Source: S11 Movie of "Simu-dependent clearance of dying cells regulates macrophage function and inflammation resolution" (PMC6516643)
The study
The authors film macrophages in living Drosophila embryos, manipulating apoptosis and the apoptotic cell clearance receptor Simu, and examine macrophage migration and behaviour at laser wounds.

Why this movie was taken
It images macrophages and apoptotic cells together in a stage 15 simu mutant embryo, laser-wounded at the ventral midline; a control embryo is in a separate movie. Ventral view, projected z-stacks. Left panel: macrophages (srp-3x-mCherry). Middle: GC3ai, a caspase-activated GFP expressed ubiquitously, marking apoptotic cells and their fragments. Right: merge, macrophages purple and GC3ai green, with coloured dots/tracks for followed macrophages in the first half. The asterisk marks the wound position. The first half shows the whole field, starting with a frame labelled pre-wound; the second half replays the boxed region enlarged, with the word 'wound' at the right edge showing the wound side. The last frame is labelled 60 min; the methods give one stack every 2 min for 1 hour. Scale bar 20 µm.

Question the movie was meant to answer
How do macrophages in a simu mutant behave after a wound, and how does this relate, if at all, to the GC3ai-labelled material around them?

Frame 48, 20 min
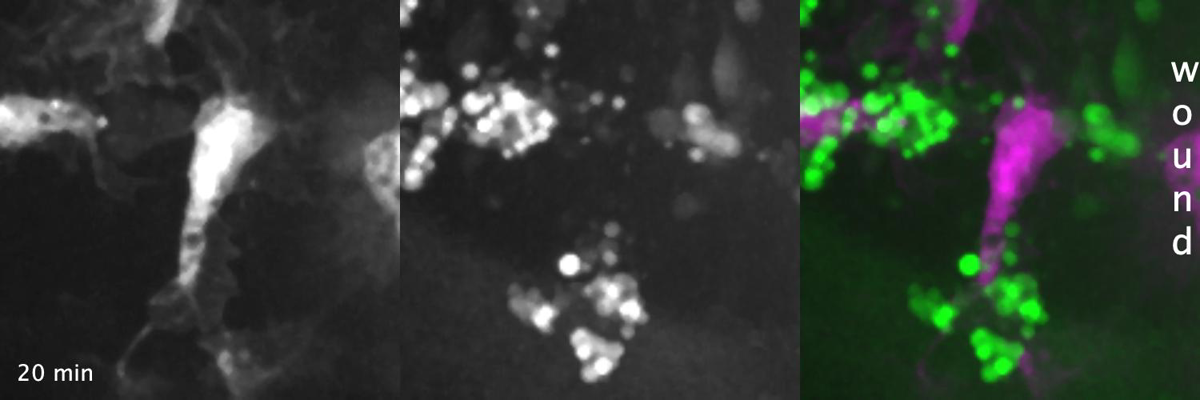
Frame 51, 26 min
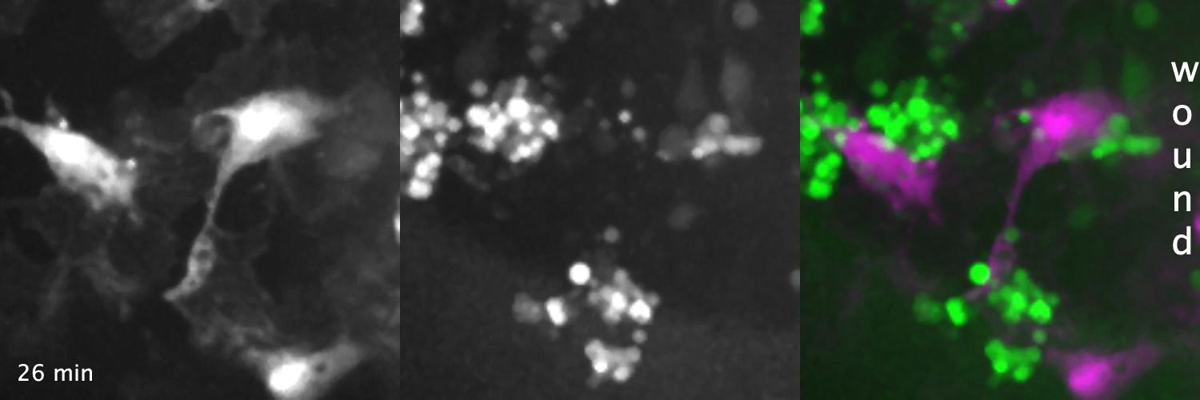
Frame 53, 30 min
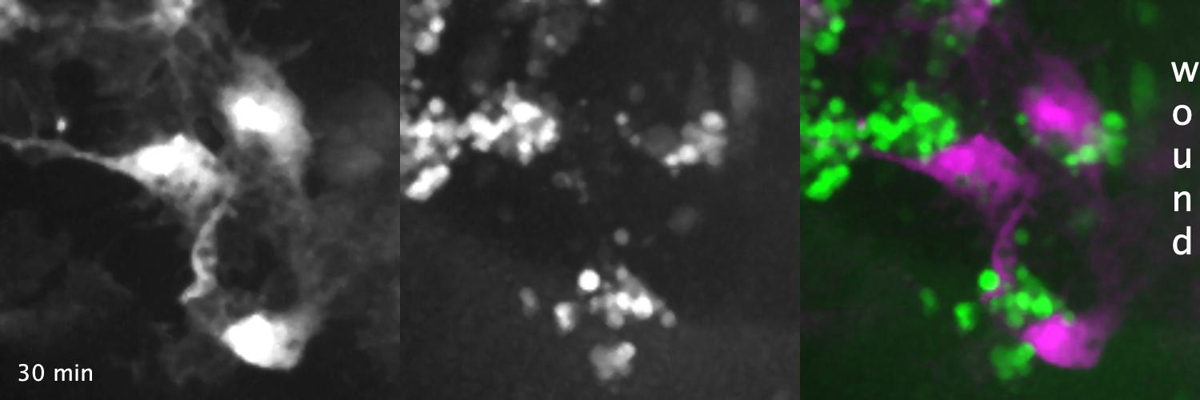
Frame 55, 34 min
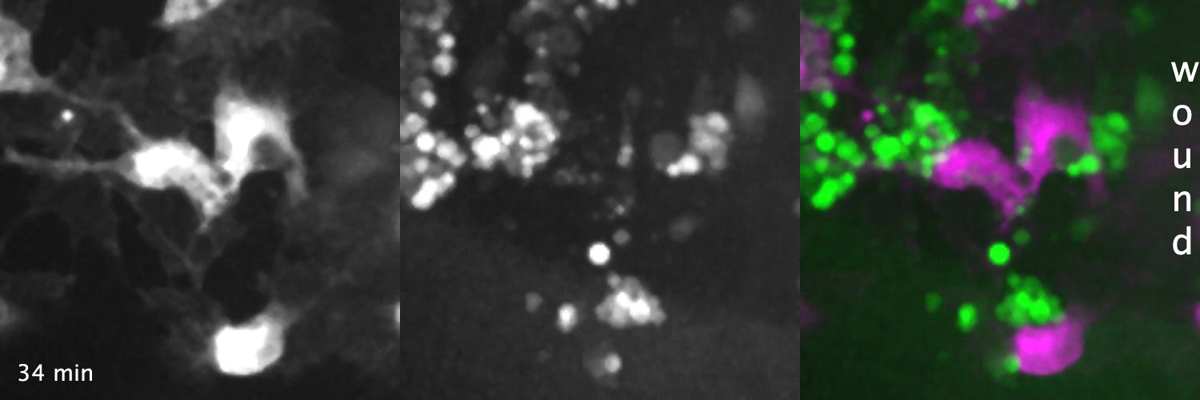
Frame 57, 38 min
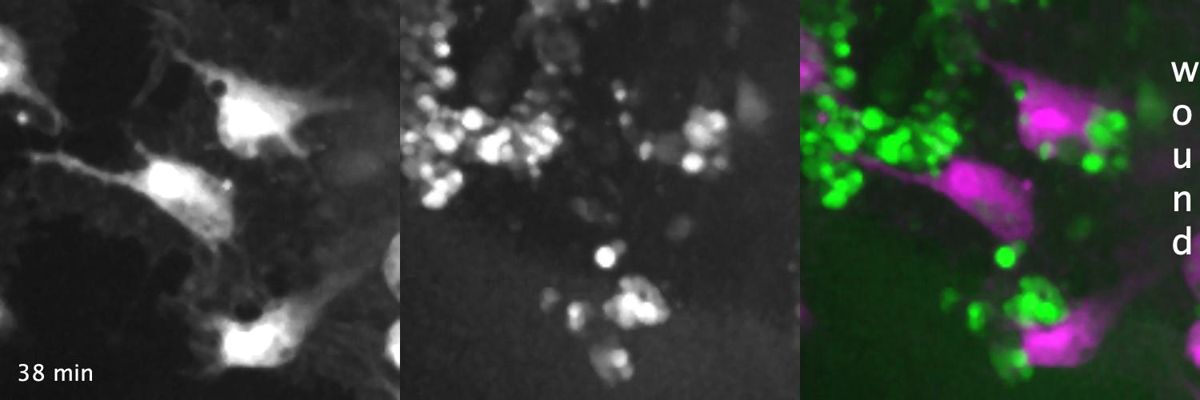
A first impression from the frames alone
A vacuole-bearing tail fragment may pass from one macrophage to another. The flank macrophage leaves a vacuole-bearing swelling at the end of a thin strand by 24-28 min. At 30 min the swelling's link to its own body is no longer resolved and it meets the other macrophage's front. At 32 min it is a rounded lobe hanging beneath the V-shaped junction of both cells, and by 34 min it has merged there. The notes leave open whether it was reeled in or taken up. At 36 min the vacuolated cell's front contains several small vacuoles, while the flank cell carries one distinct vacuole at its rear. Transfer of cytoplasm and phagosomes between macrophages (nibbling, or handing over cargo) is therefore possible. Transfer would redistribute corpse load in a clearance-deficient embryo. Both cells carry the same marker, so the movie cannot assign ownership.

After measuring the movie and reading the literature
Macrophage tail touches neighbour; handover cannot be shown
In one filmed event, a migrating fly macrophage's tail, holding small vacuoles, touches a second macrophage and disappears as a separate object within about four minutes, and the movie cannot tell whether its owner pulled it back or the neighbour took some of it.

First, what cannot be tested: both macrophages carry one marker, the stacks are projected and the cell bodies are clipped, so who owns the tail after contact cannot be measured. This is one event in one cell pair.

What is seen. A flank macrophage moves away from dying-cell fragments with its rear drawn into a strand that ends in a swelling with small vacuoles (20-28 min). A second macrophage's front meets the strand at 30 min. At 32 min a round lobe hangs beneath both cells, and at 34 min it is no longer separate. The first half of the file shows the same acquisition. The reader's description largely holds.

Evidence against retraction. From 30 min the lobe is joined more brightly to the second cell than to the flank cell in 3 of 3 frames (88 against 74, 121 against 85, 179 against 163), and the flank link is not resolved at 30 min. At 34 min vacuole-bearing material lies on the second cell's side. The tail's vacuoles are not recovered visibly by the flank cell.

Evidence against transfer. At 32 min an arm of the flank cell reaches the lobe again and is thicker at 34 min. The second cell has about ten vacuole-like spots at 28 min and no more afterwards, so the vacuoles the reader noted at 36 min do not show receipt. The bright mCherry spot on its edge has counterparts before contact. The flank body gains more mCherry than the second cell, about 55 against 27 units for a tail of 118, at three thresholds, but a third cell wanders as much, so this is only a lean. The flank cell's rear vacuole at 36 min is GC3ai-positive, unlike the main tail vacuole, so it is probably another vacuole.

Other movies. None of two opened shows a handover. S4 has a vacuole-bearing swelling on a beaded strand, possibly a small cell. In the S10 control a bright club touches another macrophage and later looks detached, so tails may sometimes be shed.

The paper does not report the event in the text searched or in Fig 7, S1 Fig or S4 Fig. Fly hemocytes are known to adhere briefly and retract on collision. Transfer between phagocytes is established in vertebrates with tests this movie lacks.

Verdict: the sequence is real; its cause is untested. Ordinary retraction under an overlapping neighbour is the most likely reading (about 60%, inferred), and some transfer stays possible (about 15%).

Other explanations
1) The second cell took up some or all of the tail: about 0.15. For: brighter junction at 30-34 min, material on its side at 34 min. Against: no gain in vacuoles; mCherry gain within noise; no isolated fragment resolved. It carries a bright mCherry spot at 36-40 min, but similar spots ride on it from 20-28 min, before contact, so this is not evidence of uptake. 2) The lobe at 32 min is largely the second cell's own protrusion: about 0.15; fits its brightness and position, but the lobe keeps vacuoles like the tail's. 3) Part of the tail was left behind: about 0.1; faint mCherry reappears at the site at 36-38 min after none at 34 min, more like new thin protrusions than debris. Artefacts: projection, left-panel saturation (about 2% clipped) and 2 min sampling make the apparent merge uninterpretable; they do not create the sequence.

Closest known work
Nearest: PMC4398973 (opened, passages), fly embryonic hemocyte collisions: lamella overlap, transient adhesion, linking actin fibre, fast retraction. Same cells and contact-then-retract; differs in involving lamellae rather than a vacuole-bearing tail. What is left as new is only this geometry, in 1 event. PMC6746390 (opened, passages): zebrafish neutrophils hand phagosomes with fungal spores to macrophages by tethered contact, proven with two markers. PMC4786427 (opened, passages): macrophages exchange membrane, cytosol and bacteria by a trogocytosis-related process. PMC7612538 (opened, passages): fly macrophages differ in corpse burden; no redistribution in the passages returned. PMC10820749 (listing only, not opened): glia-to-microglia cargo handover.

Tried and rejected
Continuity: not decisive; favours the second cell from 30 min. mCherry accounting: leans to the flank cell, inside noise; a first version assigned the tail to the second cell at 30-32 min and was discarded. Vacuole counts before and after: no gain in either cell, so the tail's vacuoles are not located. GC3ai as cargo tracer: main tail vacuole nearly negative, cannot be followed. Corrected from the first version of this report: the claims that the second cell has no bright inclusion and that nothing remains at the site were too strong; S4 was viewed in 16 frames, not 18.

